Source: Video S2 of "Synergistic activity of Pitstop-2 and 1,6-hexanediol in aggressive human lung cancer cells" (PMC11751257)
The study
The authors expose human non-small cell lung cancer cells to 1,6-hexanediol and Pitstop-2, alone or combined, and test viability and motility; they also test the combination's safety in the worm C. elegans.

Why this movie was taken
It is one of four motility movies (untreated, each compound alone, both together). Highly metastatic A549_3R cells on a 2D collagen matrix were exposed to 1% 1,6-hexanediol for 30 min, the compound was washed out, and the cells were then filmed at 37 °C. Single panel, greyscale transmitted-light images, with no fluorescent marker mentioned. Filming is stated as 10 h; the methods give one image per 600 s, but the file has 121 frames, which would fit 5 min per frame over 10 h. No scale bar or printed clock.

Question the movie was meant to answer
How do the shape and movement of the cells behave over the hours after a short exposure to the compound?

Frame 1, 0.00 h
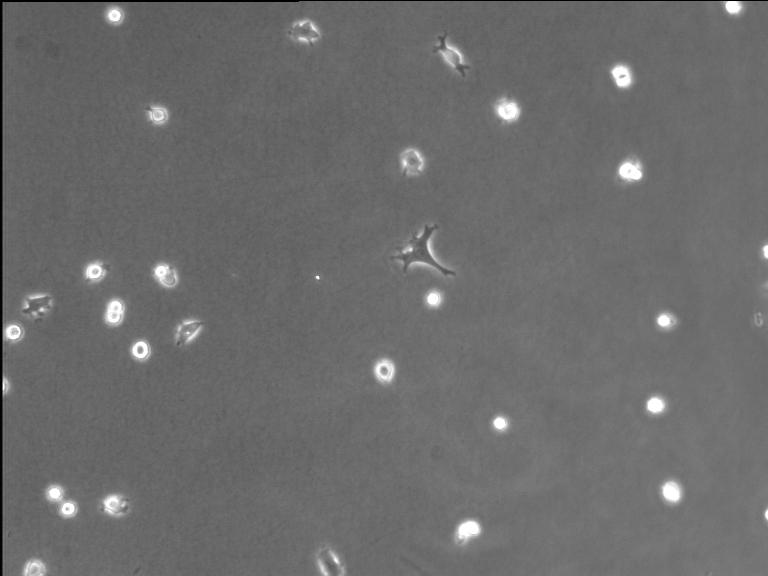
These are A549_3R lung cancer cells, scattered thinly enough on collagen that most must attach and move individually. Such cells normally grip collagen through integrins, push out protrusions by actin polymerization, and use myosin II to pull the body forward and release the rear. Turning over adhesions also requires integrins to be recycled by endocytosis. 1,6-hexanediol weakens the hydrophobic contacts that hold many protein condensates together. In other work, condensates form from adhesion proteins (PMC13396368) and, in yeast, from endocytic proteins (PMC9064294), but 1% hexanediol also strongly impairs kinases and phosphatases in vitro (PMC7948595). With the compound, if this is the hexanediol movie, already washed out, the film tests whether the cells can rebuild adhesion, polarity and movement.

At the start most cells are poorly spread: they are round and thick, so they refract strongly and shine in phase contrast. A minority hold the matrix. One central cell lies flat and dark with several tapering arms, another is a spindle with branched tips at both ends, and several are partly spread with short, ragged edges. Adhesion therefore varies widely from cell to cell. Untreated cells in the companion movie are mostly flat already in their first frame, so the rounding here fits an effect of the exposure. Unmatched time since plating, or, in some cells, division or death, could still explain it, because there is no pre-treatment frame, and this image says nothing yet about motility.

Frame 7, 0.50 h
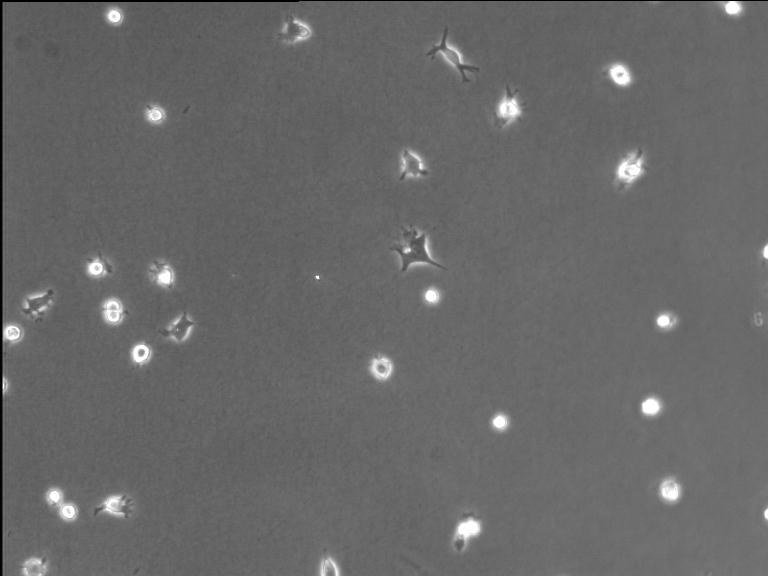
The cells that can grip collagen are now rebuilding protrusions and contractile shape, so actin assembly and adhesion work in at least part of the population. Several thick, rounded cells send out their first dark, tapering processes, including two at upper right. The ring-shaped cell above the central one becomes angular, probably because myosin II pulls its edge in between a few adhesions that hold at the corners. The spindle cell lengthens its branched arms at both ends, so neither end yet acts as a clear front.

The central cell instead thins and largely withdraws its upper arm and shortens its lower one while keeping other contacts, which means it can release adhesions as well as form them. Cell bodies shift by less than a cell length, so this is mostly spreading and probing rather than sustained migration.

Many compact cells stay round, their state still unclear. The spreading could be recovery from the compound or ordinary attachment after plating; this movie alone cannot tell.

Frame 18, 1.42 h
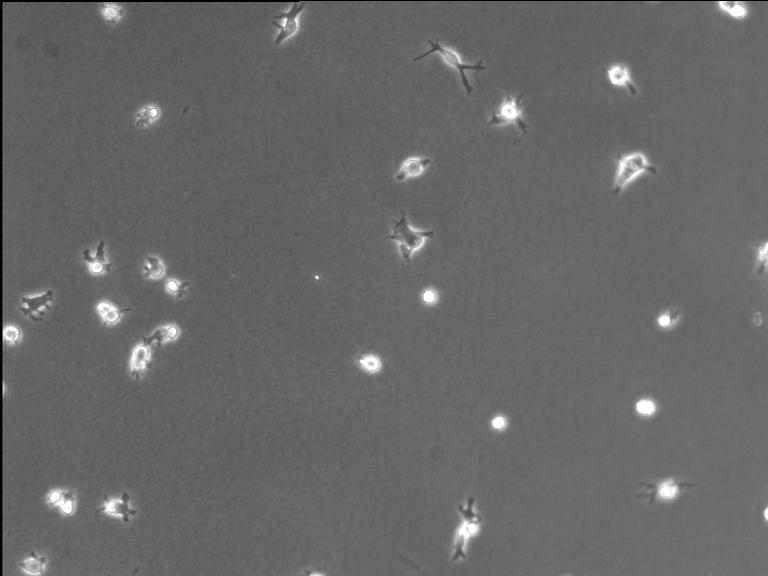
Spreading is reaching more of the population, but adhesions still turn over faster than most cells can settle on one direction. The round cell at lower right grows thin processes on opposite sides after about 1 h, its upper-right counterpart extends a single arm, and the cell between that one and the center flattens into a triangle. Actin-driven extension therefore works in cells that looked inert earlier.

Cells that were already spread can also go backward. The central cell loses its long tail within about 20 min, then builds new arms elsewhere. The angular cell above it draws up into a short spindle, and one in the left cluster gathers its body at one end, probably by myosin II contraction as some adhesions fail.

In that cluster, an apparently single cell resolves into two bodies that move apart; they may be overlapping neighbors or daughters finishing division. Net travel remains short. Several smooth, round cells still form no processes, so recovery or attachment is uneven.

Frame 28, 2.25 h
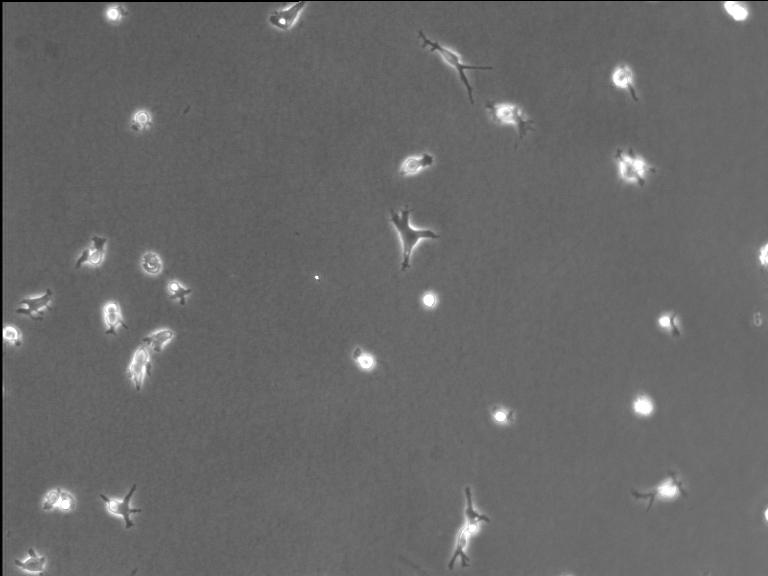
Cells that already hold the collagen are now pulling against it, and fewer, longer arms replace many short ones. The central cell turns its ragged outline into a flat body with slender arms and inward-curved edges between them, the shape expected when myosin II tension spans a few firm adhesions. A cell at lower left lengthens its stubs into several thin arms, and the spindle cell draws out its upper end while keeping two opposite arms, so it still has no single front.

Late starters keep joining: the round cell below the central one and to its left pushes out a process by about 1.8 h, and another at lower right forms short ones by 2.25 h.

Gains remain reversible. The triangular cell at upper right contracts into a compact, lobed body around 2 h, and a left-cluster cell loses its ragged edge and rounds up, probably because adhesions gave way; early division or injury cannot be excluded for the latter. Bodies still travel little, so spreading and contractility are ahead of directed migration.

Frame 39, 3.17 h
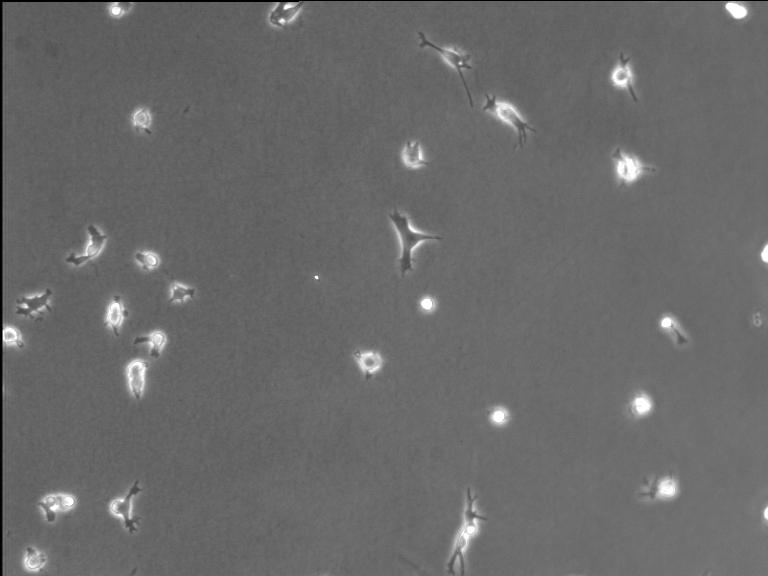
Some cells are now breaking symmetry, keeping protrusions on one side or along one axis and withdrawing the rest. The many-armed cell at lower left loses its outer arm by about 2.6 h and later the arm opposite; its body rounds up behind a dark band ending in two arms, a possible front with a contracted rear. The spindle cell drops its side branch, and the compact cell beside it draws out into a second spindle, so its earlier contraction was reversible. At far right, one cell extends a single broad-tipped arm, though its body hardly follows.

In the left cluster two cells that were in contact part by about 2.5 h, and the upper one then extends two arms. They were already separate cells at the start, so this is a contact ending rather than a division. A nearby rounded cell elongates and regrows a process, which argues against lethal injury.

Not all gain ground: two lower-right cells withdraw processes, one becoming fully round. Polarity is emerging, probably through myosin II contraction and local actin growth, but net travel remains small.

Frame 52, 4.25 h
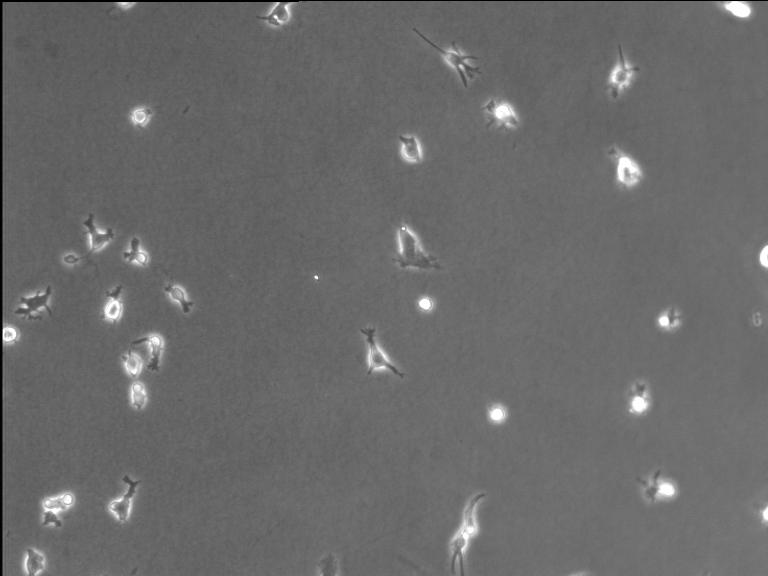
One left-cluster cell now appears to divide: its elongated body pinches at the middle by about 3.7 h and, through a thinning neck, becomes two bodies by about 4.1–4.2 h. This fits the final constriction of cytokinesis, in which an actomyosin ring parts the daughters. But this cell, round at the start, had been drawn out since about 1.4 h and did not round up again beforehand, as dividing cells usually do, and each product is at least as wide as the original round cell. Two overlapping cells pulling apart therefore remains possible. Close by the reverse happens: a doublet loses the line between its halves and becomes one ring by about 3.75 h, perhaps a failed division or two lobes of one cell rounding together.

Other cells continue to polarize. The central cell withdraws its side arm within about 15 min, then spreads a broad, flat edge below a narrowed upper end. The rounded cell below and to its left, which had held a single process, flattens between 3.3 and 3.7 h, then elongates. The upper spindle loses its long lower tail and makes short branches there, while its opposite arm thins, perhaps becoming the rear.

Its spindle neighbor contracts again, and the far-right cell loses its broad arm. One smooth round cell at right grows its first process from about 3.5 h, another at lower right extends one for about half an hour and withdraws it, and the one just below the central cell makes none. Net travel remains short.

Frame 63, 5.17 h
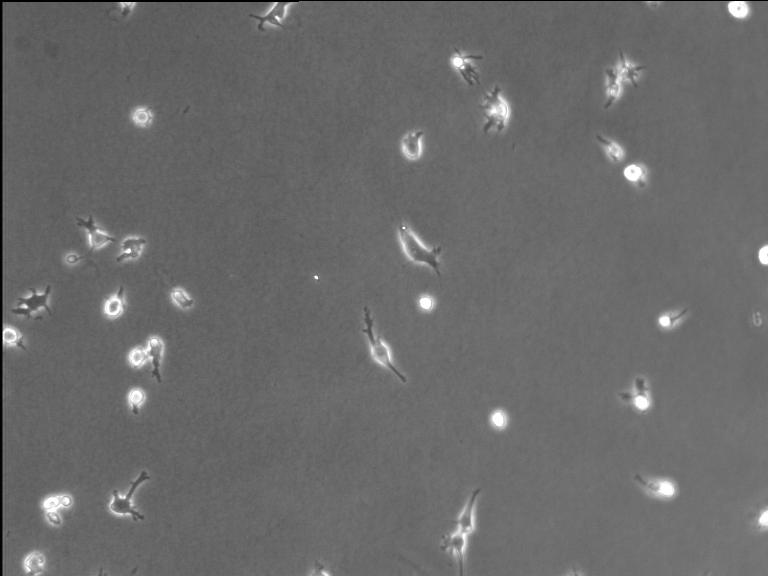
Several cells now concentrate protrusion at one end, and a rear can let go abruptly. The upper spindle keeps its long upper arm until about 4.6 h, then loses it within roughly 5 min as its body rounds up behind the short branches. That speed suggests sudden adhesion failure under myosin II tension and supports this arm having become the rear. Its compact neighbor flattens into a fan, with protrusions on one side and a smooth opposite edge. The central cell narrows its broad edge to a point, but its upper end stays anchored, so reshaping still yields little travel. The cell below it drops a corner and becomes bipolar.

At right, one bright body extends an arm, then resolves into two by about 4.8–5.0 h: an elongated cell and a round one. Extension before separation favors overlapping cells moving apart, but division remains possible. Some left-cluster cells round up again, and two smooth, round cells remain without processes.

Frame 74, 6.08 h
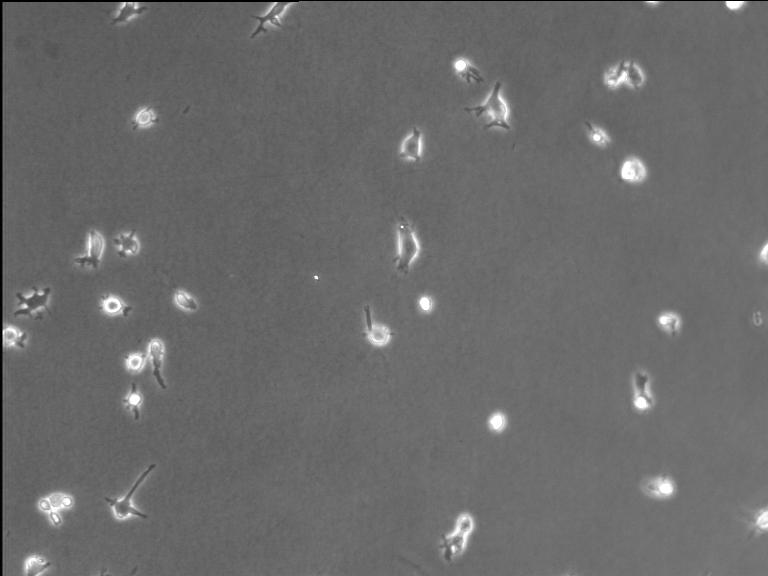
Protrusion, grip and release now link into a short crawling step in one cell. The elongated cell beside a rounded neighbor at upper right stretches away until about 5.7 h, then its rear lets go by 5.9 h and the body ends up about half a cell length forward. The leading arm shortens too, so the gain is small.

Elsewhere, release mostly produces rounding. The bipolar cell below the central one loses its lower arm within about 10 min; the body recoils toward the upper arm, which stays anchored, and later sprouts short spikes. This suggests abrupt adhesion failure under probable myosin II tension. The central cell builds a second lower corner by 5.9 h, then drops the old one, so it turns about its anchored upper end.

The fan-shaped cell consolidates ragged protrusions into three arms, and the ring-shaped cell becomes angular again. Several right-side cells lose arms, while the two smooth, round cells remain inactive.

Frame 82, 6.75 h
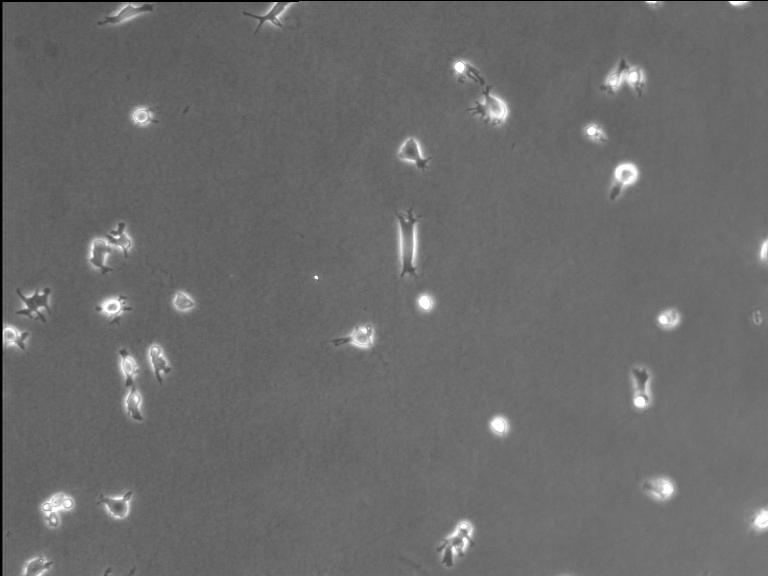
Adhesion is now being re-sited rather than simply gained: cells give up one grip and build another, often in a new direction. The cell below the central one withdraws its upper arm by 6.3 h, then extends a new one roughly at right angles, and its body shifts slightly that way. Steering therefore works, but persistence is poor. The lower-left cell pulls in its long arm between about 6.4 and 6.7 h and becomes compact, keeping two short horns.

The central cell instead straightens and lengthens between branched tips at both ends, probably because balanced pulling on opposed adhesions holds it in place. The fan-shaped cell sheds its upper arm but regrows short protrusions while keeping its smooth opposite edge, so its polarity outlasts any single arm.

A rounded upper-right cell sends out its own process from 6.3 h, and one in the left cluster flattens into a spindle, so late rounding is still reversible. Some neighbors now touch, with no clear response yet. The two smooth, round cells stay inactive.

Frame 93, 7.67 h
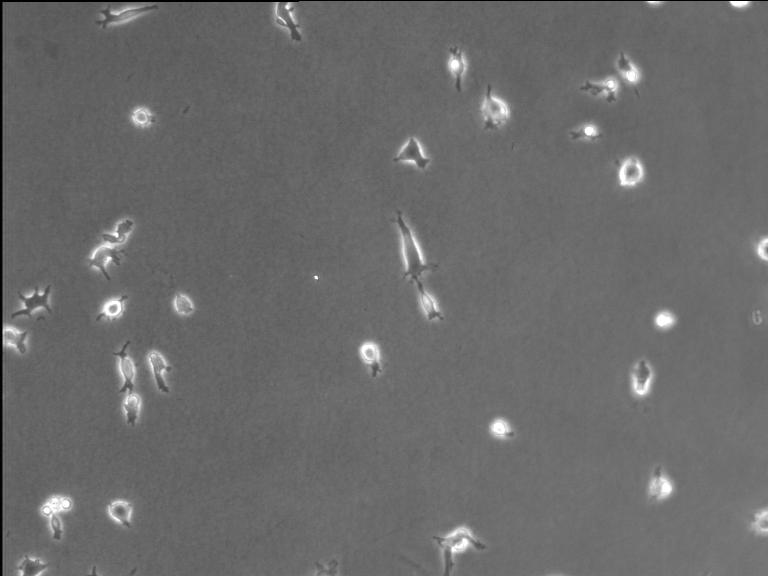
The round cell just below the central one, smooth since the start, now engages the collagen, so its long delay was not death or permanent loss of function. It begins to elongate around 7.2 h, extends a process toward the central cell by 7.3 h, and by 7.7 h is a flattened spindle with a branched far end. Once adhesions hold, actin-driven spreading takes about half an hour. Delayed recovery or late attachment could explain this; seven hours without a visible furrow makes ordinary mitotic rounding unlikely. The smooth cell at lower right makes a short process again, as it did briefly at about 2.25 and 3.7 h, so it is re-engaging.

The central cell loses its balanced shape: its lower end branches and meets the new spindle, while its upper end narrows to a long tail that stays anchored. It is polarized but hardly travels. The cell below and to its left starts a new arm by 7.1 h, before losing its old one, and its body follows by a fraction of its length, another poorly persistent turn.

At the far upper right, a body that was a single ring until about 4 h and then became two-lobed parts into two cells by about 7.6 h. Late division or overlapping neighbors crawling apart both fit. Contacts also end elsewhere: the upper spindle and its fan-shaped neighbor separate by 7.5 h. Whether contact itself triggers this is unclear.

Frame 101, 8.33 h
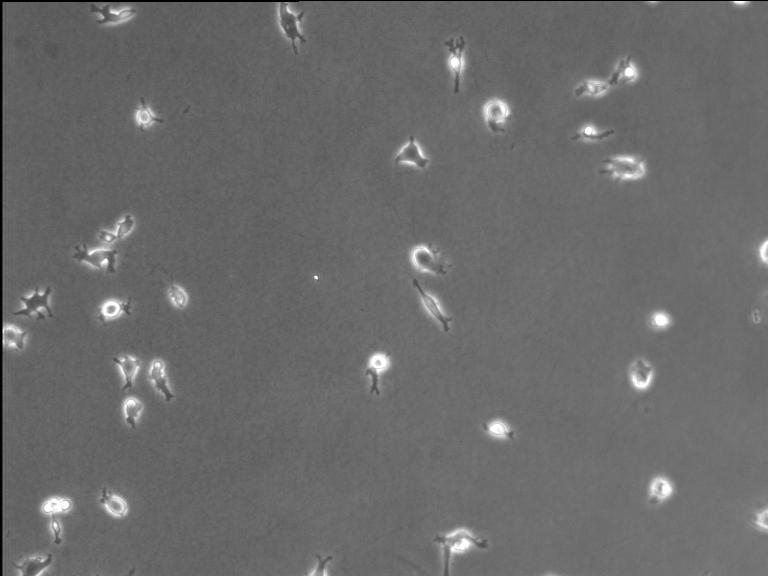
The central cell resolves its long tension by letting go at the rear. Its anchored tail thins by about 7.9 h and is gone by 8.1 h; the body shortens into a smooth, rounded back behind ragged protrusions and shifts by only part of its former length. Myosin II contraction against weakening rear adhesions would explain this. Contact with the new spindle breaks around 8.0 h, and the processes facing that spindle disappear while those pointing to one side persist. This fits contact inhibition of locomotion, but recoil alone could also have parted them. The spindle stays bipolar and lengthens slightly.

Elsewhere, the rounded cell at upper right grows several finger-like processes on one side from about 7.9 h and its body elongates that way, so new polarity still forms late. The fan-shaped cell instead loses its upper arm and rounds up, keeping only a small lower protrusion. A lower-right cell gains a second, opposite process, while another remains round. Reshaping still outpaces net travel.

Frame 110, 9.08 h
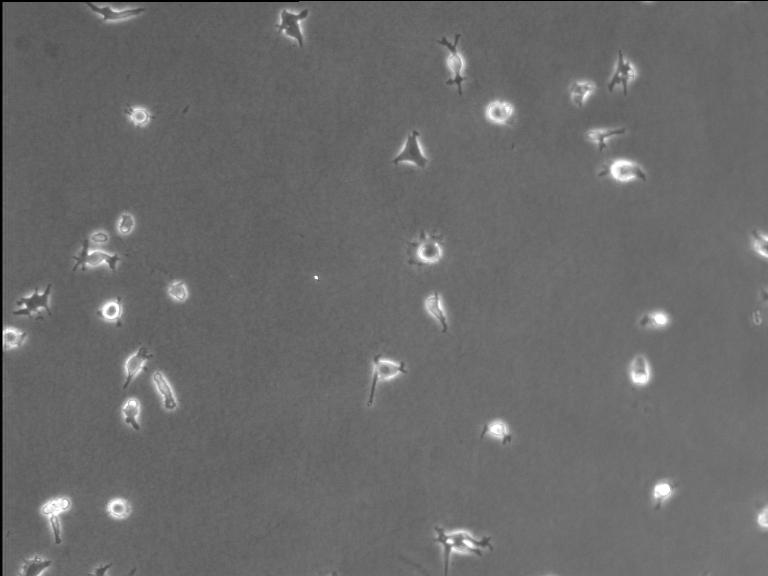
Polarity is still easily lost, so a cell that had picked a front can return to probing many directions at once. The central cell narrows toward one lower corner until about 8.8 h, then loses that grip by 9.0 h, rounds up and sends short spikes out mostly from its upper and left margins, including the formerly smooth back. The fan-shaped cell gives up nearly all of its last protrusion by 8.8 h, so its one-sided polarity is lost too.

The spindle below the central cell releases its upper end by about 8.8 h and shortens into a teardrop around its lower grip, probably by myosin II contraction. Its withdrawing arm lay nearest the central cell, but the two were already apart, so contact inhibition remains unproven.

At the top of the left cluster, an elongated cell thins to a neck and parts into two unequal bodies by about 8.8 h. Cytokinesis, a cell pulling itself in two, or two overlapping cells separating could each look like this.

Spreading continues elsewhere. The cell below and to the left stretches its one arm, then flattens into a three-cornered shape from about 8.8 h. The upper spindle rebuilds opposed branches, and the far-right cell, which had lost its earlier arms and rounded up, extends a new short process. Adhesion and contraction work, while sustained directional travel remains rare.

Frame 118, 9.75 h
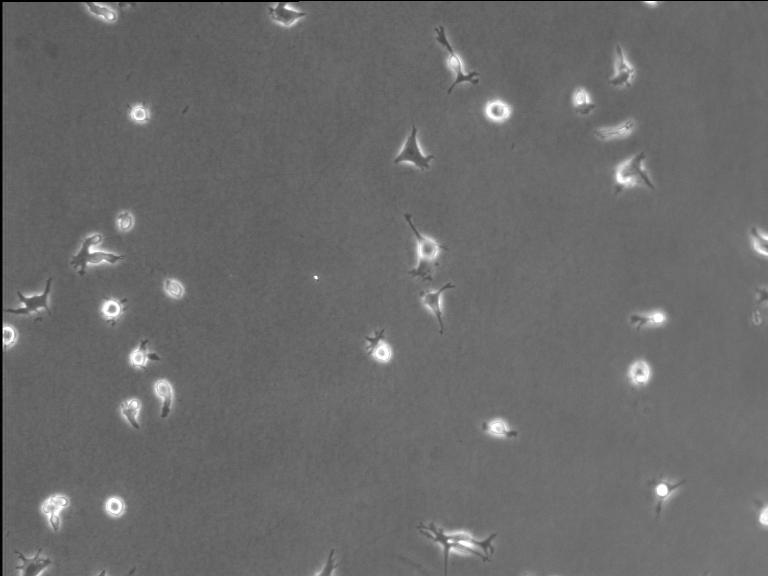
The central cell turns scattered probing into one axis: of the short spikes around its rounded body, an upper one lengthens from about 9.3 h, and a ragged lower fan appears by 9.4 h. By 9.75 h most of the other spikes are gone, probably because the adhered protrusions stabilize while the rest retract. Its body hardly moves, consistent with opposed pulling. The spindle below regrows upper corners and becomes three-armed, although the central cell's fan is extending toward it, so proximity alone does not suppress protrusion here.

The cell below and to the left drops its long arm by 9.4 h and stretches diagonally, then loses its lower-right tip between 9.5 and 9.67 h and rounds up behind a branched front, as expected from rear adhesion failure under myosin II tension. At upper right, one cell broadens into a flat, two-pointed edge, while the round former fan-shaped cell puts out a short process and withdraws it.

Near the end of filming, the cells still reshape vigorously but travel little. Many untreated cells in the companion movie also stay local for hours, so limited travel cannot by itself be attributed to the compound.

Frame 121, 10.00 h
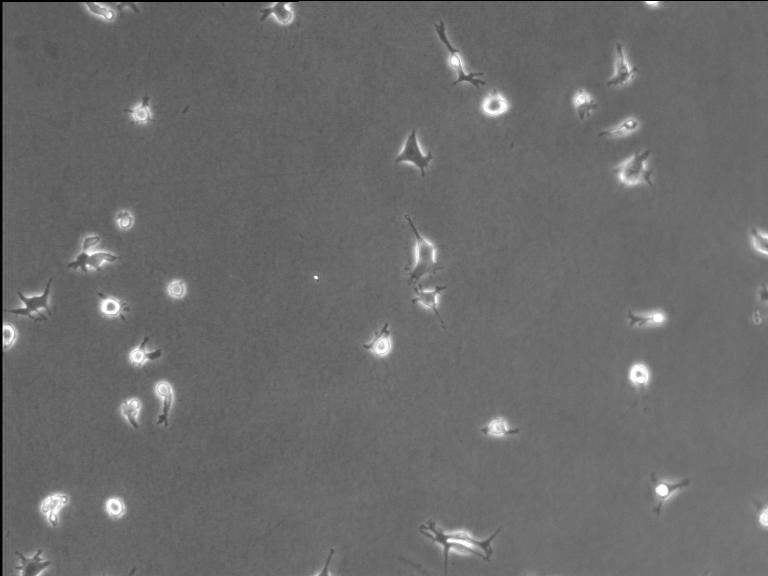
Cells are still converting rounded bodies into flattened, adhered ones as filming ends, so the spreading machinery has not run down. The central cell flattens and lengthens within about 15 min: its round, refractile body becomes a thin column drawn between the anchored upper arm and the ragged lower fan, as expected if new adhesions let it spread under tension. The fan nearly reaches the three-armed cell below, which grows short processes along the facing edge while its lower arm thins. Neither recoils, which weakens the case for contact inhibition here.

The cell below and to the left draws its body slightly toward its branched front, a short step after rear release. At upper left, a compact cell sprouts several spikes. At upper right, the two-pointed cell loses its long lower point and becomes ragged, while its neighbor contracts toward one end, leaving a thin tail. The former fan-shaped cell stays round.

Over 10 h, adhesion, contraction and repolarization worked in most cells, but persistent travel stayed rare. Untreated cells, filmed separately, started flatter and more often moved over half a cell width in an hour, yet their typical hourly shift was similar. A compound effect on the fastest movers is possible but not shown.

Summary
These sparse lung cancer cells move by linking actin-driven protrusion, adhesion to collagen and, probably, myosin II contraction. At 0 h most were round and weakly spread, whereas untreated cells in the companion movie were mostly flat from their first frame. By 2.25 h many had tapering arms, though gains were uneven and reversible. From about 3 h some cells favoured one side or axis. Three bodies parted in two: one in the left cluster at about 3.7–4.2 h that looked most like division, one at upper right by 7.6 h, and an elongated left-cluster cell by 8.8 h; overlapping cells separating could explain each. Rears released abruptly (about 4.6, 5.3 and 5.9 h), but this usually caused rounding or a short step. The cell below the central one, round for 7 h, became a flattened spindle between 7.2 and 7.7 h. The central cell lost its tail at about 8 h, rounded up by 9 h and was elongated again by 10 h, close to its starting place. Protrusion and adhesion continued to the end, while persistent travel stayed rare.

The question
The movie answers partly. Cell shape is clear: mostly round at 0 h, many-armed in part of the population by 2.25 h, then cycling between spindle, fan, star and rounded forms (6.08, 8.33 and 10.00 h). Movement is mainly local: tracked cells shifted by a median of about a fifth of a rounded cell's width per hour and two fifths over 3 h. In the untreated movie the medians were similar (about 5.8 against 4.8 pixels per hour), but moves of more than half a cell width in an hour were commoner (32% against 12% of tracked intervals). This suggests fewer fast movers and poorer spreading here. It is one field per condition, tracks break when cells touch, and the comparison assumes the same magnification, 5 min per frame here and 10 min in the untreated film. Early spreading could be recovery or late attachment, because there is no pre-treatment frame and plating times may differ. The movie's identity as the hexanediol film is itself inferred.

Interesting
1. Late spreading. The round cell below the central one waited about 7 h, then spread in about half an hour. No furrow appeared, so ordinary mitotic rounding is unlikely. Slow adhesion recovery, cell-cycle state or a local matrix difference could explain it. The timing is clear; the cause is unknown. Image paxillin and a cell-cycle reporter, with untreated cells plated in parallel.

2. Protrusion without travel. The star-shaped far-left cell and the central cell remodel arms for hours almost in place. Balanced adhesions or unstable front-rear polarity could explain this. I am fairly confident of the pattern, not the mechanism. Many untreated cells also stay local, so it need not be a drug effect. Measure traction forces, and compare untreated cells with cells given a low dose of myosin inhibitor.

3. Partings and a merger. Bodies part in two without visible rounding first, and a doublet becomes one ring by about 3.75 h. Cytokinesis disturbed by weak adhesion, or simply overlapping cells, could explain both. My confidence is low. Label chromatin and membrane, and score failed divisions in all four conditions.

